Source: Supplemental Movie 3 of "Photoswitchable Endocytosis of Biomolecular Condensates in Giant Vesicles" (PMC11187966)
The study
The authors work in a cell-free system. They put giant unilamellar vesicles containing a light-switchable lipid in contact with droplets (condensates) of the soybean storage protein glycinin, and test whether light changes how membrane and condensate interact.

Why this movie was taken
It follows one vesicle touching a condensate smaller than itself while the illumination is changed. The membrane is POPC and azo-PC (1:1) with 0.1 mol% Atto-647N-DOPE (green, marks the membrane). The condensate, formed at 150 mM NaCl, is labelled with 10 µM Sulforhodamine B (magenta). UV light (365 nm) switches azo-PC from trans to cis; blue light (458 and 476 nm) switches it back. The vesicle contains sucrose solution and sits in NaCl solution. Images are single confocal cross-sections. The printed clock (mm:ss) runs from 00:00 to 02:03; UV is switched on at about 6 s and changed to blue at about 1 min 47 s, with labels on the frames. Scale bar 5 µm.

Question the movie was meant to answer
Do the vesicle's shape and the position of the condensate relative to the membrane change under UV and blue light, and if so how and how fast?

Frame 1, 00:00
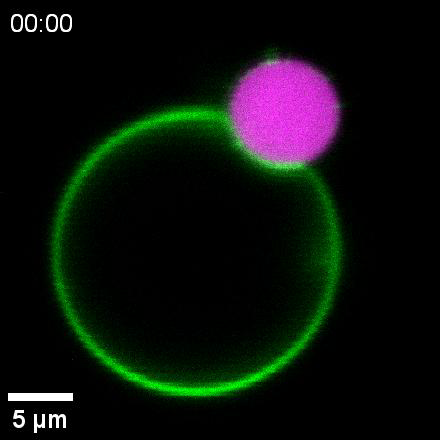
A glycinin condensate is adhering to the outside of a lipid vesicle, and the two have settled into partial wetting. How far they spread on each other depends on a balance between membrane-condensate adhesion, the interfacial tension of the droplet, and the tension and bending stiffness of the bilayer. A closed vesicle holds a nearly fixed volume over minutes, so its membrane can wrap the droplet further only if it has spare area. Azo-PC, half of the lipid here, can supply that area: in other azo-PC membranes, the bent cis form produced by UV takes up more room than trans and softens the bilayer, and blue light largely reverses this. The experiment asks whether such switching moves the droplet relative to the membrane.

UV is still off, so azo-PC is presumably mostly trans. The Atto-647N-DOPE-labelled membrane forms a smooth, nearly circular outline about 22 µm across, without visible undulations, which suggests little excess area and appreciable tension. It dents inward only where it follows the condensate, about 8.5 µm wide. The droplet stays round and mostly outside, so its interfacial tension probably resists flattening while membrane tension limits wrapping. The uniform Sulforhodamine B signal indicates a homogeneous protein phase. A small lipid patch on the droplet's far side is probably stray membrane material.

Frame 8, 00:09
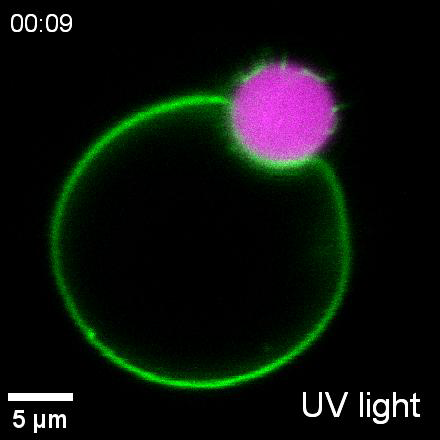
The membrane began to engulf the condensate within about a second of UV coming on, which fits azo-PC switching to cis and releasing bilayer area. Shape and contact held steady until UV at 00:06; by 00:07 the vesicle had bulged beside the droplet and both contact edges had climbed its sides, the higher one by about 1 µm. By 00:09 the bilayer covered roughly 140° of the droplet's perimeter, up from about 115°. The droplet stays nearly in place while the membrane advances around it, so adhesion is probably spending the new area on wrapping.

The vesicle also loses its circular outline, flattening on one flank, as expected if tension has dropped. Its section is about 0.5 µm wider, more than the fluid displaced by a slightly deeper dent could explain. A slack vesicle probably flattens, which other work warns can look round from above (PMC10625111), and its sharper membrane line suggests that the plane now cuts it nearer its widest level.

Lipid patches and short spikes now dot the condensate's free side. Because they increased with UV, the earlier "stray" patch may instead be light-responsive membrane, perhaps thin tubes or folds already attached there. A faint speck crossed the lumen at 00:02 to 00:03, before UV, so the vesicle probably already held some loose membrane.

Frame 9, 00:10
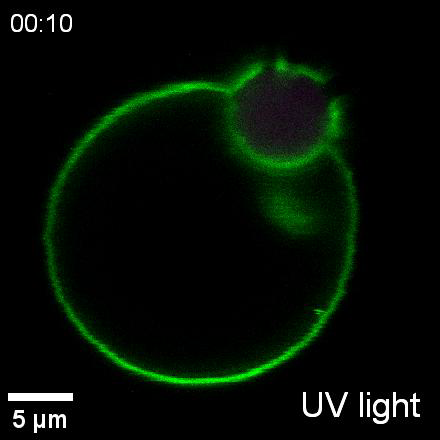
The vesicle is still wrapping the condensate, and both contact edges have advanced about another micrometre along its sides while the droplet stays in place, so membrane covers nearly half of its perimeter. This supports adhesion drawing on bilayer area released by cis azo-PC. The flattened flank has rounded out and the vesicle's cross-section is almost 1 µm wider. Even the whole droplet's volume would add only a few tenths of a micrometre, and vesicles of the same lipids without condensates also widen in section under UV (Supplemental Movie 1). The slack vesicle has therefore probably flattened, with some change in where the plane cuts it.

Membrane now also lies diffusely inside the lumen, a few micrometres from the contact zone. It is probably an out-of-focus inward fold or cluster of tubes storing area that wrapping has not yet used. On the droplet's free side, the lipid patches form a broken shell, one meeting the vesicle at its contact edge, so some may be connected to it.

The Sulforhodamine B signal has fallen about ninefold, evenly across the droplet. This is more likely an imaging change or bleaching than dissolution, since the membrane still outlines a round droplet; the loss also makes the patches easier to see.

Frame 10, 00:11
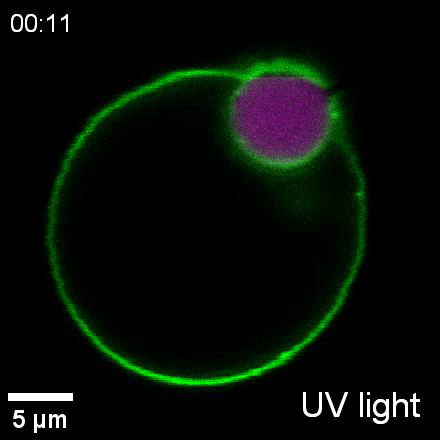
The vesicle has now wrapped more than half of the condensate. In about a second, both contact edges climbed roughly another micrometre toward the droplet's outer pole, while the droplet itself barely moved. Engulfment therefore still looks like membrane advancing over a nearly stationary droplet, with the vesicle bulging further beside it. The advance is about as fast as in the previous second, so slack bilayer is still being drawn in by adhesion as cis azo-PC probably accumulates.

The lipid patches on the outer face have merged into a thick, nearly continuous cap that meets the vesicle at one contact edge and leaves a gap near the other. This cap may be folded or tubular membrane gathered at the mouth, but one section cannot show whether it is continuous with the vesicle or seals the droplet inside. The membrane in the lumen has faded, so it was either pulled into the wrap or left the focal plane.

The Sulforhodamine B signal is partly back, at a little under half its starting level, and begins abruptly along a straight scan line near the droplet's outer side. Its loss was therefore at least partly an imaging change, and the protein phase remained intact.

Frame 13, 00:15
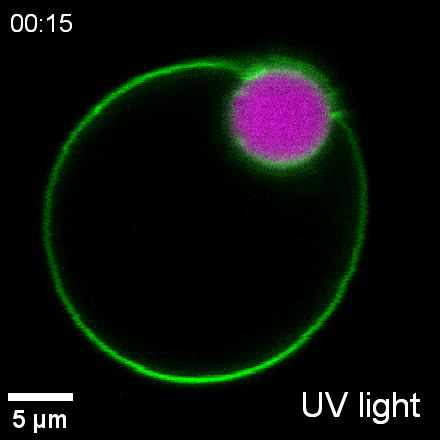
The fast phase of engulfment has ended, and the vesicle is relaxing around a mostly wrapped condensate. One contact edge has advanced only about half a micrometre since 00:11, but on the other side the free membrane swung about 1.5 µm farther along the droplet by 00:12, stopping at a bright lipid patch. There it bulges outward and turns onto the droplet in a sharp crease. The bilayer now covers a little over 60% of the droplet's perimeter in this section, about twice the starting cover, and has hardly advanced since 00:12.

The outline is smoother again but less circular than before UV, so some slack probably remains. In giant vesicles, azo-PC switching can add up to about 20% membrane area (PMC10625111), more than this wrapping needs. What stalls the edges may therefore be the cost of bending membrane around the narrowing mouth, or the lipid gathered there, although azo-PC may also be nearing its UV steady state.

The condensate stays round and sits mostly within the vesicle's outline, with its outer face still protruding by 1 to 2 µm and the mouth several micrometres wide. The lipid cap is now a fainter, more even fringe with a bright patch at one contact edge; its membrane has probably spread over the droplet, though whether it joins the vesicle remains unclear.

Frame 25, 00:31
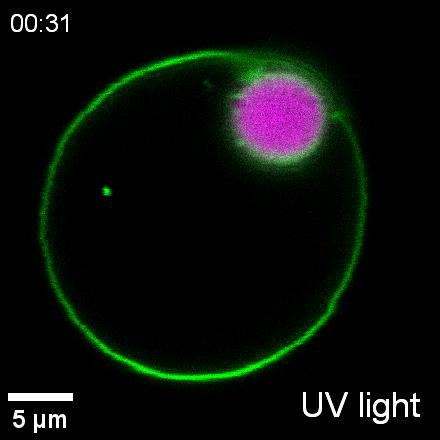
Engulfment has slowed to a creep, and the condensate now lies almost wholly within the vesicle's outline. The membrane shoulder on one side has risen by nearly 1 µm and runs into a diffuse arc over the outer face, while the opposite edge has hardly moved. That arc suggests nearly complete wrapping, but one section cannot show whether the mouth has closed.

The free membrane is less evenly round, with a straighter flank and small bends, as expected if cis azo-PC has left area to spare. Bright, mobile membrane specks cross the lumen from 00:16. They are probably small vesicles, inward buds or short tubes, free or tethered, drifting through the focal plane, and some may store spare area. A fainter speck was already present before UV, so UV did not necessarily make all of them.

The condensate's cross-section has shrunk gradually by roughly 0.7 µm; it has probably shifted relative to the focal plane rather than lost protein, since its Sulforhodamine B signal remains strong and even. Part of the apparent sinking into the vesicle could therefore be movement out of the plane.

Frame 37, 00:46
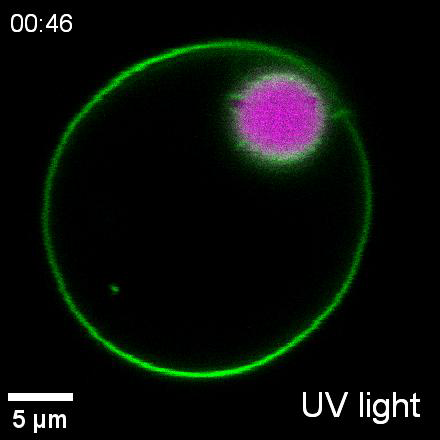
The vesicle has essentially completed engulfment in this plane: its outer membrane now arches over the condensate, mostly by 00:36, with little further progress. The shoulder above the droplet has risen by about 0.6 µm and curves as a faint, blurred arc to the opposite edge. A gap of 1 to 2 µm separates it from the droplet, which keeps its own lipid rim. This suggests two membrane layers, one wrapping the condensate and one resealing the outline, probably joined by a neck. The short membrane stub still running from the vesicle edge toward the droplet could be that neck, or a fold; its persistence argues against assuming complete separation.

The condensate neither moved nor shrank further. The free membrane's bends came and went, which fits a bilayer that remains slack under UV. Specks in the lumen keep drifting, sometimes looking rod-like, consistent with short tubes or buds holding spare area, although motion during scanning can also stretch them.

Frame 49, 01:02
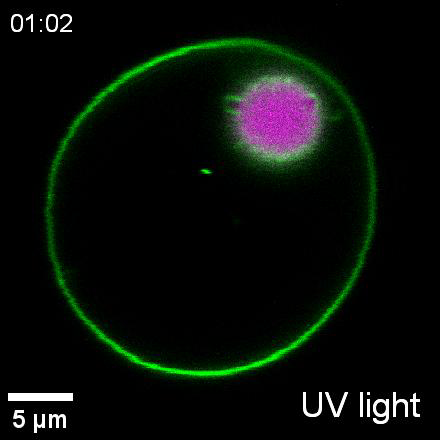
The vesicle's outer membrane has now closed into a smooth arc over the engulfed condensate in this plane. Until 00:56 it kept a kink where the membrane stub ran toward the droplet. By 00:59 the kink was gone and the outline was sharper there. The stub persists only as a faint strand between the outline and the droplet, which still has its own lipid rim.

The attachment has probably narrowed, shifted out of the section or broken. The first two would leave the wrapped droplet tethered by a neck, whereas a break would make it an internalised, membrane-coated compartment. The vesicle shifted about 0.3 µm toward its droplet side while the condensate stayed nearly still, widening the gap slightly. They are therefore not rigidly coupled, but that shift could also have moved the neck out of view.

Straighter flanks suggest the bilayer remains slack under UV. Specks cross micrometres of lumen within seconds, so some are probably free vesicles, while short spikes on the droplet's inward side stay fixed, probably as tubes or folds.

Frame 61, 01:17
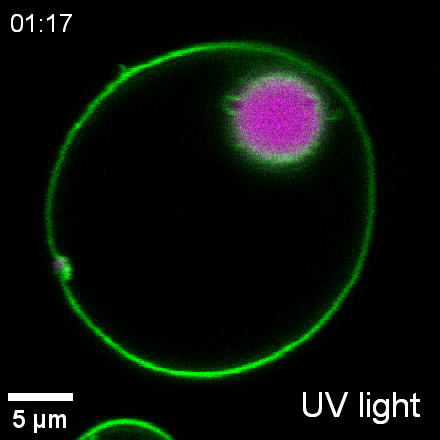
The vesicle holds its engulfed state under steady UV: the condensate keeps its place, size and lipid rim, and the outer membrane stays closed over it. Azo-PC has probably reached its steady cis fraction, leaving no drive for further wrapping. Small shifts in the free membrane, including a dip of about 0.3 µm at its upper side, fit lingering slack.

A second, much smaller condensate, 1 to 2 µm across, appears at the vesicle edge far from the first by 01:17. Its Sulforhodamine B signal lies toward the outside, with a bright lipid cap bulging into the lumen, so the membrane is probably wrapping it too. Faint blurs near this site earlier suggest it may have been attached out of plane rather than newly docked. A short outward spike elsewhere may be a tube or attached debris.

A second vesicle entered the field near the first from 01:12, and by 01:17 membrane shows inside it, possibly an inward bud or tube. Lumen specks in the first vesicle moved independently, then left the section, supporting free vesicles. The strand beside the large droplet now shows as a small hook that does not visibly reach the outline, so a tether remains unresolved.

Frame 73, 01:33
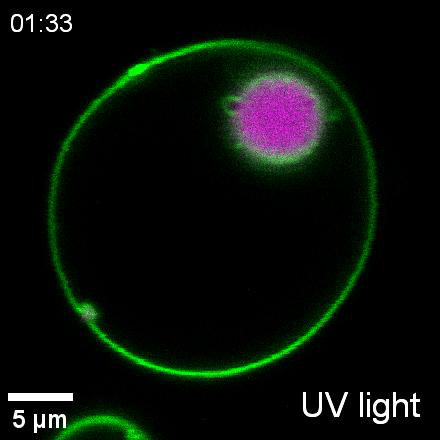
The vesicle keeps its large condensate engulfed under steady UV, and what changes is the smaller material on its membrane. The second condensate jittered in place until 01:28, then slid about 3 µm along the bilayer in 5 s, as expected for a particle on a fluid membrane. Its dim Sulforhodamine B signal now lies mostly on the lumen side of the outline, which suggests deep wrapping, though it may also have shifted in focus.

Elsewhere, the short outward spike gave way by 01:20 to a thickened lipid patch, which later compacted. It is probably a folded tube or lipid aggregate lying against the membrane. The patch and small condensate moved apart along the outline, so whole-vesicle rotation in this plane cannot explain both.

The neighbouring vesicle shows bright membrane inside its lumen, some of it touching its edge. It is probably inward buds or tubes, which condensate-free vesicles of the same lipids also form under UV (Supplemental Movie 1), so storing spare area this way does not need a condensate.

The large condensate hardly moved. A free droplet this size should wander about a micrometre or two by diffusion in this time, so a neck or contact with out-of-plane membrane probably still holds it. The hook beside it has only blurred.

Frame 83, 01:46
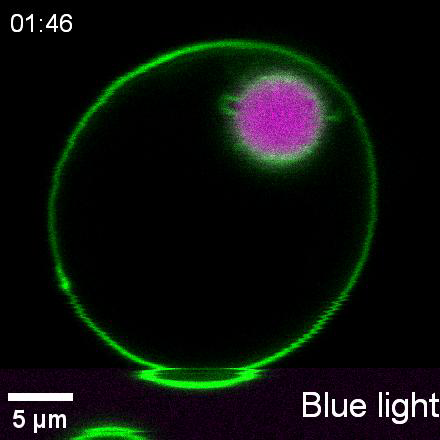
The vesicle keeps its large condensate engulfed to the end of the UV period, and the response to blue light begins within this scan. Only its lowest strip was scanned after the switch, where the background rises abruptly, so the droplet is still seen as it was under UV. Within that strip, the far side of the vesicle already lies about 0.9 µm outside its previous line. The doubled, lens-like membrane is therefore not a new compartment: its upper arc is the old position and its lower arc the new one, as the vesicle moves during the scan. Azo-PC is probably returning to trans fast enough to move the bilayer within a fraction of a second, presumably as it starts to pull out of the wrap, although the contact zone itself cannot show this yet.

Until then the droplet kept its position, size and lipid rim, so the wrapped state remained stable with azo-PC probably at its UV steady state. Its outward strand is sharper but still stops about 1.5 µm short of the outer membrane, leaving a tether unresolved.

The small condensate left the section by 01:35. The lipid patch slid about 1 µm along the bilayer by 01:37, then faded. Lipid spots seen later, including one near the condensate's former site, could be either structure crossing the plane again.

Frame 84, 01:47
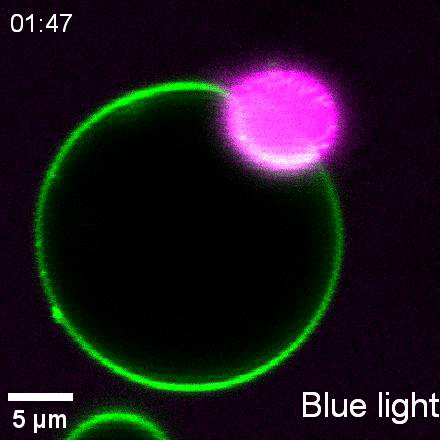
The vesicle expels its engulfed condensate within about a second of the switch to blue light, returning to partial wetting. Azo-PC is presumably going back to trans, shrinking the bilayer's area and restoring tension, so membrane is pulled out of the wrap. Both contact edges have retreated to the droplet's sides, leaving bright Atto-647N-DOPE on the inward face and a row of small lipid patches on the outer face, which may be remnants of the membrane seen there during wrapping. The condensate barely moves; the vesicle as a whole recoils about 2 µm and becomes a taut circle.

Its section narrows from about 25 to 23.5 µm, more than losing the droplet's volume explains. A slack vesicle, probably flattened under UV, may have become more spherical, though focus could contribute. The droplet looks wider again, partly from brighter Sulforhodamine B signal and perhaps from refocusing.

Such rapid release without visible rupture argues that the wrap was still connected by an open neck, not a separate compartment. The displaced strip at 01:46 lies within about 0.3 µm of the new outline, so the response had already begun during that scan.

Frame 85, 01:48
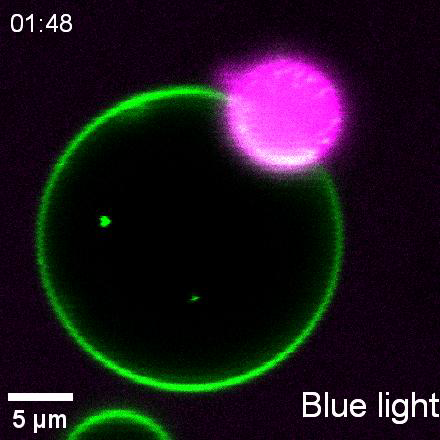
The vesicle is finishing its expulsion of the condensate, and the fast phase is largely over. The droplet's outer pole has moved about 0.7 µm farther out while its inward face has stayed put, so its section has changed from slightly flattened to nearly round. Interfacial tension could restore that shape, but the flattening may also have been a scan distortion from the droplet moving outward during the 01:47 image. One contact edge has slipped back about 0.4 µm; the other has hardly moved.

The outline has shrunk only slightly, to about 23 µm, and stays smooth and circular, as expected if returning trans azo-PC has taken up most of the slack. Atto-647N-DOPE still lines the inward face, so adhesion persists and partial wetting resembles the starting state.

Two compact lipid specks now lie in the lumen. They are probably free vesicles formed during the UV period and drifting back into the section, although membrane newly shed during the recoil is possible.

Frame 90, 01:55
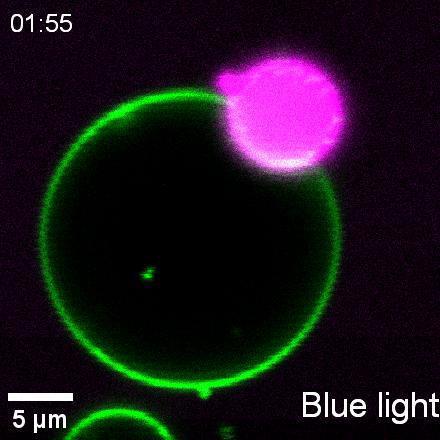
The vesicle has settled into partial wetting under blue light, with both contact edges fixed on the condensate's sides and Atto-647N-DOPE still lining its inward face. The outline tightens by only about 0.4 µm in width, mostly by 01:51, and stays circular. Azo-PC has probably reached its blue-light steady state, with membrane tension and adhesion balanced again, though a slight focal shift could also give that small shrinkage.

A small condensate, 1 to 2 µm across, sharpens at one contact edge from a blur already present at 01:48, so it probably moved into focus rather than forming. It may be the one that travelled along the membrane under UV. It stays distinct from the large droplet for several seconds, perhaps kept apart by lipid or by slow, viscous fusion.

A lipid particle outside drifted in from 01:50 and appears to have docked on the far side of the vesicle by 01:52. Lumen specks come and go, supporting free vesicles. They may be membrane that was not recovered after UV, but a speck was in the lumen before UV too, so they do not prove a loss.

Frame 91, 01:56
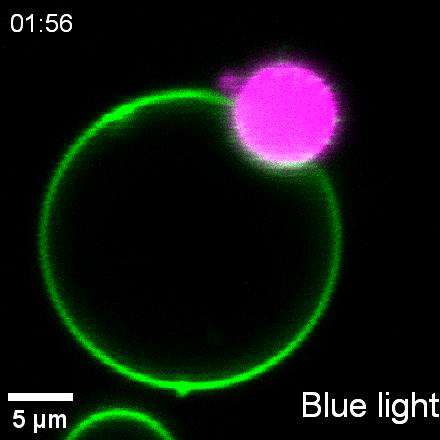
The vesicle and condensate hold their partially wetted state: the outline keeps its size and circular shape, and the contact edges stay essentially in place with Atto-647N-DOPE lining the droplet's inward face. The condensate's section looks about 1 µm narrower, but it contracts evenly about a fixed centre while the surrounding Sulforhodamine B background also falls. This is therefore probably weaker excitation, not protein loss, which also means that part of the droplet's apparent growth at the blue switch was signal brightening. If the blue laser was turned down or off despite the label, the unchanged shape fits trans azo-PC persisting, as expected from its thermal stability.

The small condensate remains distinct at one contact edge, its dimming largely shared with the background. The docked lipid particle slides about 1.7 µm along the membrane in a second, so its attachment remains mobile and the bilayer is probably still fluid although taut. A lipid patch on the vesicle's free flank sharpens, perhaps membrane moving into focus, and the lumen speck leaves the section.

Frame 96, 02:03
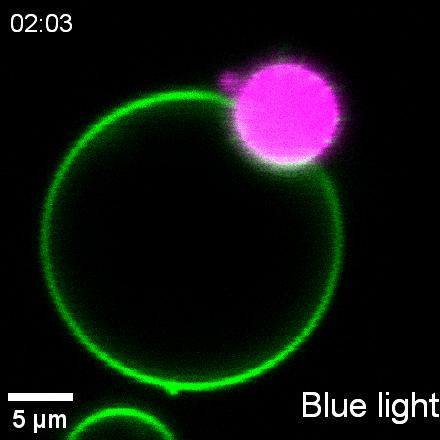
The vesicle and condensate stay in partial wetting to the end of the movie, with no further release and no re-engulfment. The outline keeps its width and circular shape, both contact edges hold, and Atto-647N-DOPE still lines the droplet's inward face. The bilayer covers about 130° of the droplet's perimeter, slightly more than the 115° or so at the start, and lipid patches remain on its outer face. Tension and adhesion are therefore probably balanced, with azo-PC mostly trans. Over this single cycle, the fast phase of wrapping took several seconds under UV and was followed by a long creep, whereas blue light undid it within about a second. Restored tension probably pulled membrane out of the wrap; in other azo-PC vesicles the blue-light response is also somewhat faster than the UV one (PMC10625111).

The docked lipid particle wanders back and forth by up to 1.5 µm, so its earlier slide was probably one diffusive step on a fluid bilayer. The lipid patch on the free flank fades by 02:00, and brief bright spots appear elsewhere on the membrane, so some lipid aggregates probably still cross the section. The small condensate remains unfused beside the large one, though touching may be only apparent in this plane.

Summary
The vesicle and glycinin condensate form an adhesive pair whose wetting depends on spare membrane area. Before UV (00:00), the vesicle was round and probably taut, and the droplet sat mostly outside, with membrane covering about 115° of its perimeter. UV came on at 00:06, and bending began by 00:07. As azo-PC presumably switched to cis, released area and lowered tension, adhesion drew the bilayer around a nearly stationary droplet. The fast phase ended by about 00:12, with a little over 60% of the perimeter wrapped (00:15). Creep then carried the outer membrane over the droplet by about 00:36 and closed the outline smoothly by 00:59. This state held, with a slack outline and mobile specks in the lumen, until the light changed. Blue light reversed it: the vesicle was already moving during the 01:46 scan, and by 01:47 the droplet protruded again and the vesicle was circular, presumably because returning trans azo-PC restored tension. Partial wetting at about 130° then persisted to 02:03, so release stopped short of detachment.

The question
Yes. UV took the pair from partial wetting to apparently complete engulfment, and blue light returned it close to the start. Compare 00:00 with 00:15 and 01:17, then 01:47 and 02:03. UV acted within about 1 s; the fast wrapping took about 6 s and closure in this plane nearly a minute. Blue moved the vesicle within a fraction of a second, and release was seen by the next frame, about 1 s later. The vesicle's section widened from about 22 to 25 µm, then ended near 23 µm.

The movie clearly answers whether and how fast shape and position change. It answers how only partly: tension, area and isomer fraction were not measured. One section cannot establish three-dimensional closure, and the droplet's own section shrank under UV, so some of the change may be movement out of the plane. The wider section is not caused by the condensate: vesicles of the same lipids without condensates widen by about 15% under UV and recover in blue (Supplemental Movie 1), probably from added area and flattening. This movie shows one vesicle and one cycle, without an azo-PC-free control; other vesicles of the study show similar UV wrapping and blue release (Supplemental Movies 4 and 5).

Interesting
1. The engulfed droplet was probably never fully separated. Its outline looked closed for about 45 s, yet blue light released it within about 1 s without visible rupture, which suggests a hidden open neck. I am fairly confident. Fast z-stacks, or photobleaching the droplet's lipid coat and watching for recovery from the outer membrane, would test this.

2. Release was faster than wrapping. Tension may pull membrane out quickly, while wrapping slows as the mouth narrows or cis conversion runs out. In vesicles with less azo-PC the blue-light response is also faster, 0.34 against 0.53 s (PMC10625111), but that gap is too small to explain seconds of wrapping and a minute of creep. I am confident of the difference here, but not of the cause, because light doses may differ. Matching the switching rates while measuring tension would separate these explanations.

3. Some spare membrane is probably stored in buds or tubes. Under UV, lipid patches grew on the droplet's free face, specks crossed the lumen, and a neighbouring vesicle that entered at 01:12 showed membrane inside it. Whether any was lost is unclear: patches and specks were seen after blue light, but a few were there before UV. Repeated cycles with three-dimensional imaging could track lost area, and a soluble outside dye could show whether buds carry external fluid.

